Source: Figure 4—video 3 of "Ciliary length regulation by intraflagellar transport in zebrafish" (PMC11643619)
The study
The authors film IFT, the transport of protein complexes along cilia, in several organs of living, anaesthetised zebrafish larvae, and test which factors influence it.

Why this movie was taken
It belongs to a set filming ear crista cilia in different mutants (kif17, kif3b, bbs4, ttll3). No genotype is printed in the frames; from the text and file order this one is the bbs4 mutant (BBSome component), at 4 days post-fertilization. The larva carries Tg(hsp70l:ift88-GFP), switched on by heat shock; Ift88-GFP labels the IFT complex. Single panel, one greyscale channel (GFP), single focal plane, spinning-disk confocal. Exposure 200 ms; the printed clock runs from 0.00 to 23.76 s (about 0.24 s per image if there are about 100 distinct images). Some frames in the file are repeats. The scale bar is probably 10 µm (value given in the paper, not printed in the frames). No wild-type control is shown in this file.

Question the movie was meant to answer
How does the Ift88-GFP signal behave along ear crista cilia when bbs4 is mutated?

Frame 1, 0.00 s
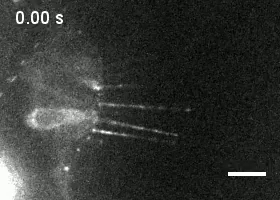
These are sensory hair cells of an ear crista, which detects head rotation; each sends one long kinocilium into the fluid-filled lumen. A cilium makes no protein of its own, so IFT trains carry material along its microtubules: kinesin-2 motors move them to the tip and dynein-2 brings them back. Ift88 belongs to the IFT-B complex, so Ift88-GFP marks the trains in both directions. The BBSome, which includes Bbs4, rides on trains as an adaptor, mainly helping to export membrane proteins. In C. elegans it also helps hold the IFT-A and IFT-B parts of trains together, so the test here is whether trains still load, travel and turn around without Bbs4.

At the start, the mutant cells have built long cilia containing Ift88: four extend from the epithelium, the longest roughly 24 µm if the bar is 10 µm. Uneven, brighter stretches along them probably represent trains or clusters of trains, and signal reaches the far end of at least two, so Ift88 entry does not absolutely require Bbs4. One flask-shaped cell body holds a cytoplasmic pool around a dimmer nucleus, and a bright spot at the base of the uppermost cilium is probably Ift88 gathered near the basal body. The fading of some shafts may only mean they leave the focal plane. Movement and direction cannot be judged yet.

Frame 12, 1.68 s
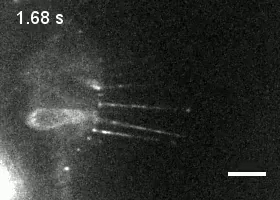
Ift88 is already moving outward along the mutant cilia, so kinesin-2 appears able to pull trains without Bbs4, while some Ift88 stays in place. In the cilium from the flask-shaped cell, the outermost compact cluster advances from about 21 µm to a little over 21 µm from the base and a second from about 15.6 to 16.2 µm. In the neighbouring long cilium two more trains each gain about 0.5 to 0.8 µm. That is roughly 0.3 to 0.5 µm/s, though 1.7 s gives only rough speeds. Growth is too slow to explain it, and drift or tilt is unlikely because other spots on the same cilia keep their distance from the base. No returning train can be followed yet.

Other Ift88 stays put: the end spot on the neighbouring long cilium, a bright patch about 3 µm from the base of the lowest cilium, and a spot partway along the uppermost one. The end spot is probably Ift88 held at the tip, where trains are known to disassemble and rebuild before returning. The shaft spots may be paused trains or sites that successive trains pass through. The basal pool of the uppermost cilium also persists, with no clear sign of depletion or build-up.

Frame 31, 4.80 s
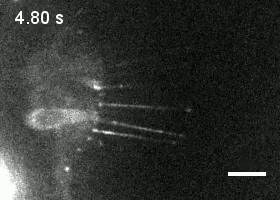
Trains keep travelling outward in the mutant cilia, more slowly than IFT in many other systems (0.5 to 2 µm/s). In the long cilium next to the flask-shaped cell, one train moves from about 11.2 to 12.3 µm from the base at roughly 0.4 µm/s, and a fainter one nearer the base keeps a similar pace; overlap between trains makes this shaft look more even in single images.

In the flask-shaped cell's cilium, the outermost cluster moves on from about 21.3 to 22.1 µm. The faint end spot is therefore a train still approaching the tip, at only about 0.2 to 0.3 µm/s, rather than a settled tip pool. The train behind it, near 16 to 17 µm, advances only about 0.5 µm, so trains in this cilium are moving more slowly than those next door. Trains can evidently travel far along the shaft without Bbs4.

The patch near the base of the lowest cilium persists and becomes more drawn out, so it is probably a lingering or repeatedly refilled site. The neighbouring tip spot and the uppermost basal pool also persist, with no clear build-up.

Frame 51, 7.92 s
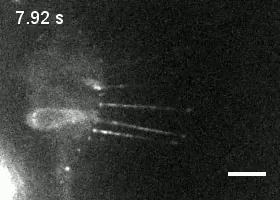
IFT now runs in both directions in the mutant cilia, so dynein-2 can carry Ift88 back without Bbs4. Between about 5 and 8 s, faint trains move toward the base in three cilia: from about 16 to 13 µm in the flask-shaped cell's cilium, from 12 to 8.5 µm in the neighbouring one, and from 12 to 9 µm in the lowest. Their speed is about 0.8 to 1.1 µm/s, roughly twice that of most outward trains. Another leaves the tip region of the neighbouring cilium at about 5 s.

Outward traffic continues. The neighbouring cilium's long-followed train goes from 12.3 to 13.8 µm, and in the flask-shaped cell's cilium the outermost train slows as it nears the end, from 22.1 to about 22.8 µm. In the lowest cilium, the drawn-out patch resolves into beads as a train leaves it, moving from about 4.5 to 5.7 µm at roughly 0.45 µm/s.

Beyond a dim outer shaft, the lowest cilium keeps an end spot about 21 µm from the base, probably a tip pool. Spots about 5–6 µm along the flask-shaped cell's cilium and the uppermost one hold position while trains pass, so they are held Ift88 or refilled sites. The basal pool shows no clear change.

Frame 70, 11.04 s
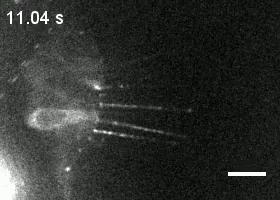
Trains keep travelling outward, and one now reaches a mutant cilium's tip. In the flask-shaped cell's cilium, the slow outermost train arrives at about 23 µm by roughly 9 s and stops there as a tip spot. The tip region now holds about twice the Ift88-GFP of the first seconds, so this pool was supplied by a train that arrived without Bbs4. A tilt into focus is unlikely to explain it, since the signal moved steadily along the shaft before stopping.

In the long cilium beside it, the bead that now stands out about 15 µm from the base is the same outward train followed from about 11 µm, still moving at about 0.4 µm/s. A returning train from that tip crosses it, heading toward the base at about 1.2 µm/s. In the flask-shaped cell's cilium, a new outward cluster forms near 12 to 13 µm.

The lowest cilium's end spot flickers between images without clear loss. Its train from the base has moved out to about 7 µm, while the spots 5–6 µm along two other cilia stay fixed, favouring held Ift88 or repeated refilling.

Brief, aligned flecks in the surrounding tissue lie off the cilia; they are probably fast-moving particles, not IFT.

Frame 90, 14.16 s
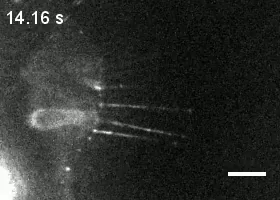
Turnaround now becomes likely in the mutant cilia, because a returning train leaves a tip soon after one arrived. In the flask-shaped cell's cilium, faint Ift88 departs from about 22 µm at 11 s and moves inward to roughly 19 to 20 µm by 14 s, at about 0.9 µm/s, while the tip region loses about a quarter to a third of its signal. The train had reached that tip about 2 s earlier; in Chlamydomonas, trains rest at the tip for about 3 s on average before the first return (PMC5662288). Whether the same Ift88 turned around cannot be told, and some signal stays at the tip.

In the long cilium beside it, the bead followed from near the base has moved on to about 16 µm, so it has not dispersed. Several trains overlap over the first 12 µm, including one returning past 12 µm. In the flask-shaped cell's cilium, an outward cluster now stands out near 13.5 µm, advancing at about 0.25 µm/s.

In the lowest cilium, one outward train passes from about 7 to 8.4 µm and another from 15 to 16 µm, both near 0.4 µm/s, and its end spot persists. The spots about 5–6 µm along the uppermost and flask-shaped cell's cilia remain fixed, favouring holding sites.

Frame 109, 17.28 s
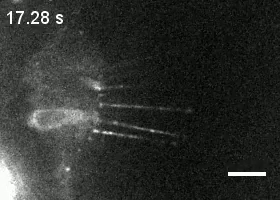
Trains continue to cross in both directions in the mutant cilia, with no sign of a blockage. In the flask-shaped cell's cilium, the cluster about 14 µm out moves from 13.5 to 14.3 µm in 3 s, a steady 0.25 µm/s. It is therefore travelling rather than paused, although at little more than half the pace of outward trains in the other two cilia. A returning train comes inward to about 17 µm, about 1 µm/s, having left the tip region a few seconds before. The spot nearer the base stays fixed.

The neighbouring long cilium carries its followed train outward to 17.6 µm at about 0.4 µm/s. A returning train passes from about 11 to 9 µm; with its earlier course, this one has now crossed more than half the cilium from the tip region at a little over 1 µm/s.

In the lowest cilium, outward trains advance to about 9.4 and 17.8 µm and a returning one moves from 12 to 9.5 µm, so the separating and merging beads are at least partly trains passing each other. Its end spot persists. In the uppermost cilium, the basal pool and the 6 µm spot persist, with no lasting change between them.

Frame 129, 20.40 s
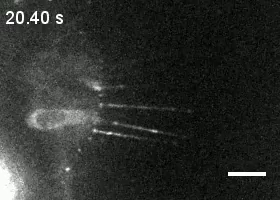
Outward transport continues in the mutant shafts, at speeds that differ between cilia. In the flask-shaped cell's cilium, the cluster moves from about 14.3 to 15.1 µm, still close to 0.25 µm/s, as it has done for some 10 s. It is now brighter and more compact, with a dimmer shaft beyond it. It is a slow train, or several close together, rather than a stalled block. The other two cilia carry outward trains at about 0.4 to 0.5 µm/s under the same conditions, so loss of Bbs4 alone does not explain this slowness; the cause is unknown.

In the neighbouring long cilium, the bead about 4 µm short of the tip spot is the train followed since the start, now at 18.9 µm and still outward bound. In the lowest cilium, Ift88 near the base shifts outward from about 2 to 4 µm, and a train farther out reaches about 18.5 µm. A faint inward path toward 6 µm is probably a returning train.

The neighbouring tip spot is dimmer than at the start by more than bleaching of the cell body would account for, while its shaft is not, so its tip has probably lost some Ift88 or tilted slightly from focus. The uppermost basal pool persists.

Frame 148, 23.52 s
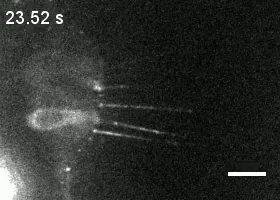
Ift88 appears to return from beside the slow cluster while the cluster itself moves on. In the flask-shaped cell's cilium, a train heads inward from about 15 to 12.5 µm between 20.6 and 22.5 s, at about 1.1 µm/s. The cluster loses about a quarter of its peak, yet remains a distinct outward peak, slowing slightly and reaching 15.6 µm. The inward train may have crossed it on its way from farther out or split from it. In Chlamydomonas, reversal before the tip is very rare (PMC5662288), so crossing is more likely. Either way, the shaft is not blocked.

The neighbouring cilium's followed train reaches about 20 µm, having gained over 9 µm since the start at about 0.4 µm/s, but has not yet arrived at the tip. In the lowest cilium, outward-moving Ift88 has brightened the stretch about 4 µm from the base, and the end spot persists. The uppermost basal pool and its fainter 6 µm spot persist.

Over nearly 24 s, trains move both ways without Bbs4, with no progressive build-up at tip or base. Deciding whether Bbs4 loss subtly changes speed or frequency still needs more cilia and sibling controls.

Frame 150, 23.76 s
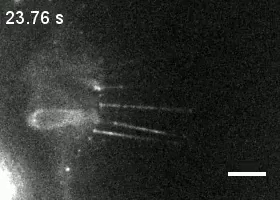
The Ift88 pattern does not visibly change beyond flicker in this last image, as expected: in 0.24 s an outward train at the 0.25 to 0.5 µm/s seen here covers about 0.1 µm, and a returning one about 0.25 µm, near or below the resolution limit. The flask-shaped cell's slow cluster, the neighbouring cilium's tip spot and the train approaching it, and the uppermost cilium's basal pool and 6 µm spot all persist.

In the lowest cilium, Ift88-GFP beyond about 10 µm looks dimmer and the end spot is barely visible. Trains clearing several micrometres of shaft this quickly would need to move at roughly 20 µm/s, and similar dips occurred earlier between successive images, so noise or focus is likelier than a real loss.

The mutant cilia therefore end the movie still loaded with Ift88 and still carrying trains. Their entry, outward travel and return do not strictly depend on Bbs4, if the genotype is as inferred.

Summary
Sensory hair cells of the ear crista each extend a long kinocilium, which relies on IFT for its protein supply. Kinesin-2 carries trains outward and dynein-2 returns them; Ift88-GFP marks both. At 0.00 s, four cilia of the presumed bbs4 mutant already contain Ift88, the longest about 24 µm if the bar is 10 µm. In the three brightest, trains move outward at about 0.2 to 0.5 µm/s and faint ones return at about 0.8 to 1.2 µm/s. One in the long cilium beside the flask-shaped cell can be followed from about 11 to 20 µm over the whole movie. In the flask-shaped cell's cilium, a slow train reaches the tip at about 9 s and Ift88 leaves inward from 11 s, as expected of turnaround. A second cluster there travels from about 12 to 15.6 µm at 0.24 µm/s without stalling. Tip spots persist in three cilia and the uppermost cilium keeps its basal pool and a spot 6 µm out. At 23.76 s, all four cilia still hold Ift88, without progressive build-up at base or tip.

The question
The movie answers largely. In presumed bbs4-mutant cilia, Ift88 enters (0.00 s), travels outward (1.68 s onward), returns (7.92 s), and reaches and probably leaves a tip (11.04 to 14.16 s). Crista cilia of the same transgenic line, filmed in the study without a stated mutation, show the same crossing traffic, with followed trains at about 0.4 to 0.5 µm/s outward and 1.1 to 1.4 µm/s back. Most mutant trains fall near these speeds, so Bbs4 is not strictly required for train entry, travel or return. That fits its main known role in removing membrane proteins; in C. elegans, BBS-4 acts redundantly with BBS-5 in clearing receptors from cilia (PMC4493597). Only a few trains in three cilia could be followed, so a mild change in speed, frequency or train integrity cannot be excluded. Ift88 alone cannot show whether IFT-A and IFT-B stay together, and the genotype is inferred.

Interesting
1. The uppermost cilium keeps an Ift88 spot 6 µm from its base for nearly 24 s, and the flask-shaped cell's cilium keeps one about 5 µm out while trains pass. They could be held Ift88 or repeatedly refilled sites. Persistence is fairly certain, the cause is not. Photobleaching a spot would test this: slow recovery favours holding, rapid recovery refilling.

2. In the flask-shaped cell's cilium, bright outward trains move at about 0.24 µm/s, little more than half the speed of those in its neighbours. The slow speed is fairly certain, since fixed spots rule out drift; the cause is not. Large trains, closely spaced trains or local differences in the microtubules could all slow them. Measuring speed against train brightness in many mutant and sibling cilia would show whether Bbs4 matters.

3. One tip gains Ift88 when a train arrives and loses some as Ift88 moves back about 2 s later. This is probably tip turnaround without Bbs4, but confidence is moderate because it is one event and the returning signal is faint. Photoconverting a single arriving train and timing its departure would show whether Bbs4 loss changes tip dwell time.

